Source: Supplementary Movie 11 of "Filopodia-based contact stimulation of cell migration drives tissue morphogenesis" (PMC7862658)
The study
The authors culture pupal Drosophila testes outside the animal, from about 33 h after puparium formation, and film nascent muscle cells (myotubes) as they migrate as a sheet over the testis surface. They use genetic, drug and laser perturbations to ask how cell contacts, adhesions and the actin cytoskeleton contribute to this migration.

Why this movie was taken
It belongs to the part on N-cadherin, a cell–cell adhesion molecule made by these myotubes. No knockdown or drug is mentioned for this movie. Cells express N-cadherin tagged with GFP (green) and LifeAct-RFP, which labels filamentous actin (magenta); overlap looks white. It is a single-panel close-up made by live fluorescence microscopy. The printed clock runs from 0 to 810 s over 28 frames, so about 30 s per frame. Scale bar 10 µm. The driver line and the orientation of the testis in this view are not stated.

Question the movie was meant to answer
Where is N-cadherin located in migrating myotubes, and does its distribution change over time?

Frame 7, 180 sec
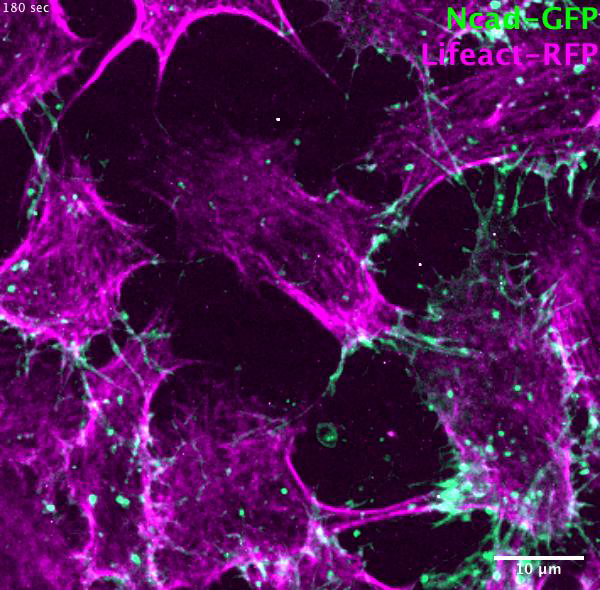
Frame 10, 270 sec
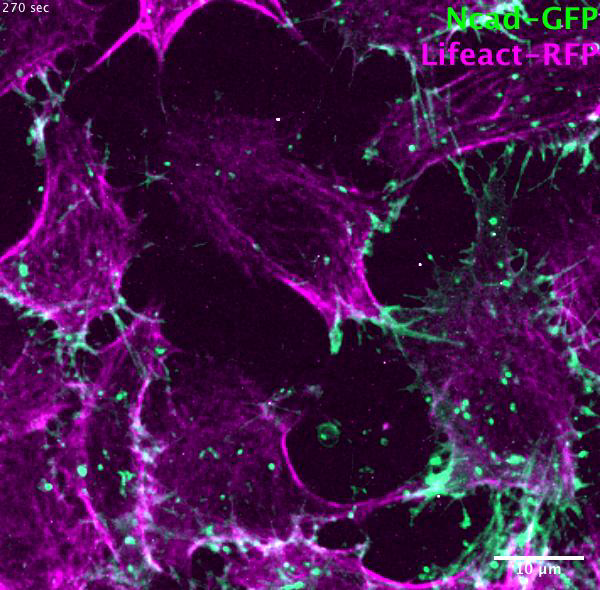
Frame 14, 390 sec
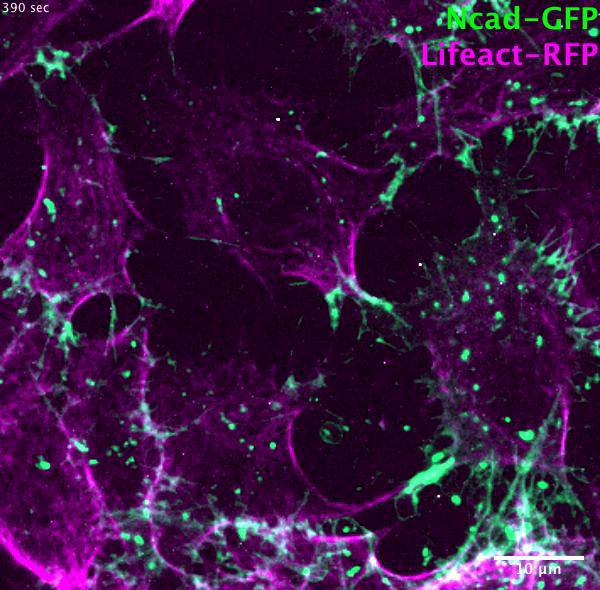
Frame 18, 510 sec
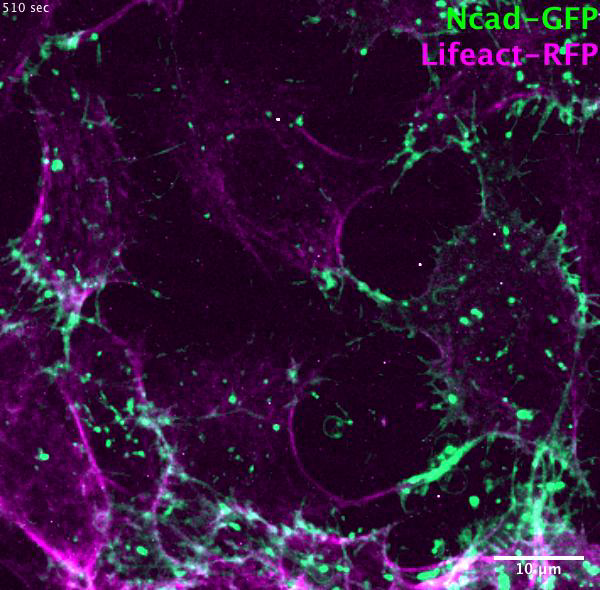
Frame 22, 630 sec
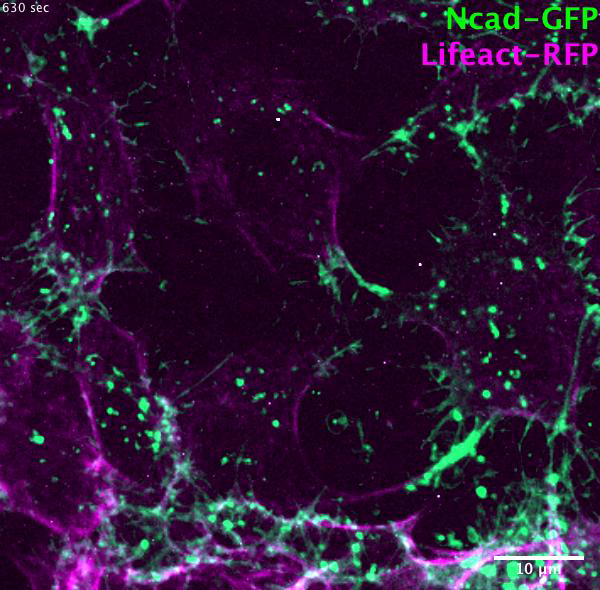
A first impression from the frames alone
The wedge ends on a nearly stationary actin arc, so it may act as an anchor or brake. Seen: from about 180 s the lower cell's concave actin margin and the lower end of the wedge stay almost in place relative to the debris in the gap, while the central cell and the neighbour's rear advance by several µm. The wedge gains length mainly at its upper, neighbour-side end. The notes treat the wedge as a long-lived junction in a moving sheet and do not say that one side barely moves. Inference: the wedge may join a moving cell to a stalled margin, lengthening because one end is fixed. It could set where the sheet lags and where a gap stays open. Contractile concave arcs pinned at adhesions are known from other cultured cells; tension is not measured here.

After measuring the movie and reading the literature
Cell junction stretches from a nearly still edge
In one film of a moving sheet of fly muscle cells, one adhesion-rich junction narrows and lengthens between an actin-lined edge that hardly moves and a neighbour that moves on, but nothing in the film shows that it holds the neighbour back.

No test here can show an anchor or brake: cutting, tension measurement and an endogenous tag are missing, and the one indirect test came out mixed. What follows concerns one wedge in one movie.

In this close-up of migrating testis myotubes, a bright N-cadherin wedge links the rear of one cell to the end of an actin cable running along the concave edge of a lower cell. The first reader saw that the edge hardly moves while neighbours do.

The view drifts by 2.3 µm, so I measured against a speck of debris in the gap. The bottom of the concave edge stays within about 1 µm, and its left limb creeps 2-3 µm inward. Central and upper-right cells advance 5-6 µm and the neighbour's rear about 6 µm. From about frame 12 the wedge lengthens by 1.0-2.4 µm depending on threshold. Its upper end moves 2.6-4.4 µm and its lower end about 2 µm. It narrows at all four thresholds, but its area rises at three, so growth may add to drawing-out. Earlier lengthening cannot be measured, and saturation prevents any statement about cadherin amount. The lower cell's interior may also move forward, though that track is weak. The observation is largely right, with a lower end less fixed than described.

A brake should slow the attached neighbour as the wedge is stretched. Its rear margin speeds up (0.57 to 1.43 µm/min), but three other landmarks on it slow. Two of four landmarks on cells without the wedge slow too. Slowing is therefore not specific, and a weak tether is not excluded. Later most of the field slows. Bleaching is strong, so light damage is a possible, untested reason.

A nearly still gap edge is not peculiar to this movie. In the wild-type half of Movie 13, one gap's lower limit stays roughly in place for 48 minutes while two tracked nuclei beside it advance 14-15 µm, without substrate registration. The wedge could not be checked elsewhere. The tagged protein is a UAS transgene, so the junction could be larger than normal.

The paper describes gaps ringed by contractile cables whose constriction closes them, and shows that blocking myosin enlarges them. Fig. 4g stops at 210 s, before the measured stretching. Junctions pulled unequally are known from endothelium, and slow cable-lined gap edges from keratinocytes. This is best read as a local example of familiar mechanics: real unequal displacement, plausible stretching, no demonstrated braking.

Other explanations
1. Field-wide slowing or light damage explains the late standstill (frames 21-28). About 55%. For: 5 of 5 landmarks in a check, four of them on three cells without this wedge, are slower than in frames 15-21; strong bleaching. Against: the neighbour's body green track does not slow late (about 0.7 µm/min); it does not explain the still arc in frames 9-21. Light damage was not tested.
2. Registration, drift or display artefact. About 5% for the arc, 25% for the exact wedge length. For: 2.3 µm drift, one reference dot, saturation, threshold dependence. Against: same sign at 4 of 4 thresholds; cell displacements exceed the error.
3. A retraction tail of the neighbour, or N-cadherin accumulating at the neighbour side, not a stretched two-cell junction. About 30%. For: no cell-specific label; area rises at 3 of 4 thresholds. Against: narrowing at 4 of 4 thresholds.
4. UAS-N-cad-EGFP overexpression makes an unusually persistent junction. About 30% as a contributor. For: a check. Against: endogenous N-cadherin is also enriched on filopodial bridges in fixed tissue.
5. The cable or junction holds the gap open. About 10%. Against: loss of contractility enlarges gaps (Fig. 7h).

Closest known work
Nearest opened outside the source: PMC4947187 (opened, passages): endothelial VE-cadherin focal adherens junctions under unbalanced actomyosin pulling move toward the pulling cell, with a front and a trailing end. Same: junction between unequally moving cells. Differs: endothelium, VE-cadherin, the junction displaces. What is left as new is only the local geometry in one myotube pair: a wedge narrowing between a gap cable and an advancing neighbour.
PMC7862658 (source, opened): same tissue, N-cadherin contacts, cable-lined gaps, myosin-dependent integrity; no tracking of one junction against a still margin.
PMC4309897 (opened, passages): keratinocyte gap cables partly connected to substrate, slow first phase of closure; non-adherent patterns, no cadherin wedge.
PMC5769643 (opened, passages): testis myotubes need cadherin and myosin II; no such junction dynamics in the passages read.
PMC8110786 (abstract only): tensile asymmetric adherens junctions between leader and follower endothelial cells.

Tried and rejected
Whole-frame green registration follows moving cells, so the debris dot was used. A first arc-bottom tracker jumped from 8 to 11.7 µm at frame 20, possibly when a second cable entered the window; a restricted window removed the jump. Wedge length before frame 12 was rejected as unreliable, and integrated N-cadherin because of saturation. My earlier wording that the neighbour speeds up during stretching rested on its rear margin alone; the other three neighbour landmarks slow, so the brake test is now called mixed. Movie 21 has 5-min frames and no N-cadherin: gap-size context only. Movie 10 has visible drift and was not measured. Searches found no report of this geometry; that is a limited search, not proof.

